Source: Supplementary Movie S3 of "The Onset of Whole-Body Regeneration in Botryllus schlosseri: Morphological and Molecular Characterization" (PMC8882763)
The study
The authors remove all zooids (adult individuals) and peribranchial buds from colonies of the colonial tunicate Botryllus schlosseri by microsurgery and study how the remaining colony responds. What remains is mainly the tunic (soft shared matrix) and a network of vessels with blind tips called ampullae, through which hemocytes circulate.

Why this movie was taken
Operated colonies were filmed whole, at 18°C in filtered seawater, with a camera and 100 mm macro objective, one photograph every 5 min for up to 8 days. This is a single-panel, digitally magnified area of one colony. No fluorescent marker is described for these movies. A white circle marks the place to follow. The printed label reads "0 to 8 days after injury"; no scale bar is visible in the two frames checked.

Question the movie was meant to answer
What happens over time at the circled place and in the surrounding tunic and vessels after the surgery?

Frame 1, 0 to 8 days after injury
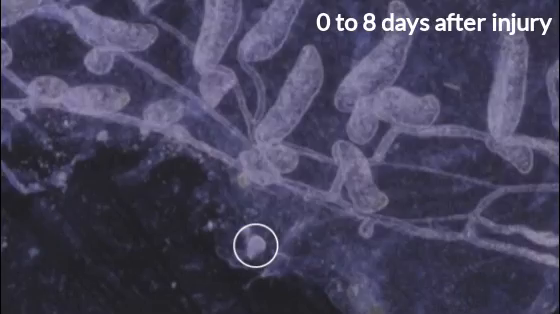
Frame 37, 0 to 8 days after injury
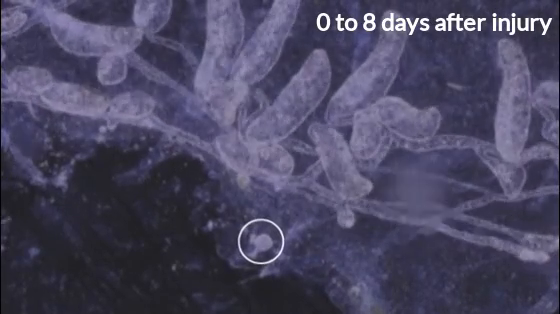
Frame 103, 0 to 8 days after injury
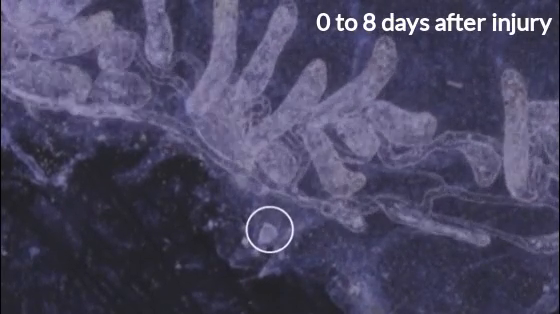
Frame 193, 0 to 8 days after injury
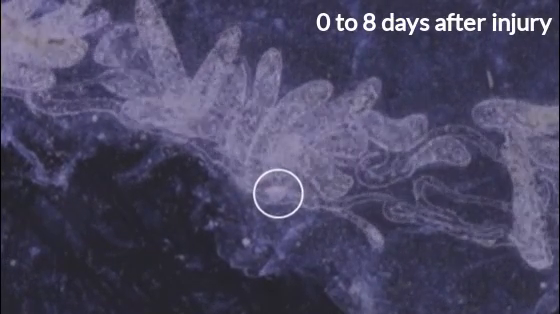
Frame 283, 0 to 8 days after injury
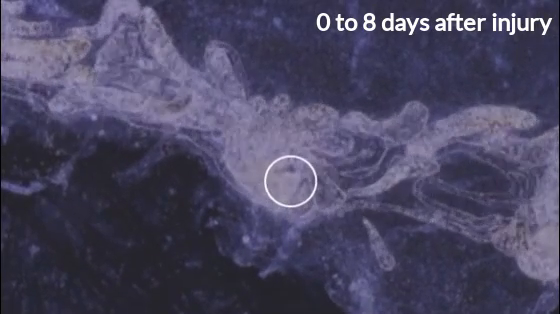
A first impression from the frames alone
An extravascular fragment travels to the contracting vessels before it grows. Seen: the compact body crosses the tunic to the base of the ampulla rosette while staying about the same size, and bright specks near its starting place hardly move. Growth and pigment come only after it meets the vessels. Known (cited in my summary): buds missed by surgery can move through the tunic and rejoin vessels. Inference: a fine tether, local tunic traction or the fragment's own motility carries it, and vascular contact may license growth. The cause of the movement is unexplained.

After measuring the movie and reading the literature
Leftover tissue crosses the tunic to vessels
In this one filmed case, a tiny scrap of tissue left at the wound moved to the blood vessels while most of the measurable matrix around it stayed nearly still, an event the authors already reported; what moved it is untested.

What is missing first: the moving force and the role of vessel contact cannot be tested on this file. What follows concerns one body in one movie.

The circled object is a compact bright body at the cut edge of the tunic. In the first 50 frames two bright arms on its wound-facing side join it to debris; these part at about frames 56-66 and the body rounds up. No vessel joins it to the network at the start. It then moves 58 px, about three of its own diameters, to the base of the ampulla cluster between frames 1 and 171, with no measurable growth. Speed stays below 0.4 px/frame until about frame 100, peaks near 1 px/frame at frame 136 and collapses at about frame 161, when it meets the vessels.

The first reader's control holds for the fast phase. Five fixed marks move 0-2 px; 39 nearby tunic patches move a median of 1 px while the body moves 45 px, and the method does detect vessel movement. Bulk contraction or drift does not carry it then. Against this, the closest debris speck moves almost with the body in the slow phase before stopping, a few patches move several pixels, and the ring hides the nearest tunic. A thin process or a small moving sleeve remains possible; none was resolved.

Of three fragments tracked in other movies, two moved. In Movie 5 one moves 44 px beside a retracting ampulla, which favours a pull from vessels. In Movie 8 one moves about 14 px. In Movie 7 the fragment stays put and a vessel tip joins it, so long travel is not needed for joining.

Whether contact licenses growth is unsettled. The body is obscured until about frame 520, its identity resting on the authors' ring, and pigment appears earlier in nearby vessels.

The event is the paper's central result: fragments move through the tunic, are surrounded by vessels and form a zooid, with chemotaxis and vessel sprouting offered and the mechanism called unknown (Figures 2 and 8). Nourizadeh et al. 2021 reported missed buds migrating through tunic, fusing with vessels and then enlarging. Several supplements remain unopened. What is left as new is one measured path against tunic marks. Self-movement or very local traction is somewhat favoured (about 55%), by inference from a single fragment.

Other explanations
1. Bulk tunic contraction or photo drift: against for the fast phase, marks 0-2 px, nearby patches median 1 px. For the slow phase (about 15 px) local tissue movement is not excluded, because the nearest debris moved similarly. About 5% for the whole journey.
2. Fine tether, or very local tunic drawn in by remodelling vessels: none resolved, but a thin process or a moving sleeve under the ring would be missed. Movie 5, where the body follows a retracting ampulla at roughly constant gap by eye, favours this. About 35%.
3. Recoil when the wound-side arms break: parting at frames 56-66, fast phase only from about frame 101; unlikely, about 5%.
4. Vessels come to a still body: seen in Movie 7; here the body covers most of the gap and the near vessel edge shifts slightly.
5. Contact licenses growth: cannot be told. Order in one sequence, outline hidden for hundreds of frames, and brown pigment appears in nearby vessels at frames 431-461, earlier than in the body.
6. Ring as artefact: the ring is added annotation that enlarges steadily; the body was segmented separately and departs from its centre by up to about 5 px.

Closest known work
PMC8882763 (source, opened): same event, same movie; no trajectory or tunic reference in the parts read.
PMC8675491 (Nourizadeh et al. 2021, opened; nearest independent paper): in B. schlosseri, missed buds 'migrated away from their original location through the tunic, and restored contact with the peripheral blood vessel', and once fused increased in size. Same sequence, including growth after fusion; differs in tissue identity (secondary buds, about 250 x 100 um). No force or tunic-strain measurement in the passages read.
PMC4173039 (vessel sprouting; search result only, not opened).
Left as new: only one measured path against tunic marks and its slow-then-fast profile.

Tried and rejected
Corner tracks near the body followed the drawn ring and were discarded. A diagonal streak in the side kymograph is the ring's edge. Ring radius was rejected as a size measure. Automatic body area after about frame 171 was rejected because it merges with vessels. Faint lines in the gap did not hold up as a tether in the aligned median. The Movie 5 displacement grid mixes body, ampulla and annotations and was not used. The Movie 5 edge-speck track failed at once. Movie 8 tracking had no separate tunic reference, so its 14 px is displacement in the picture only.

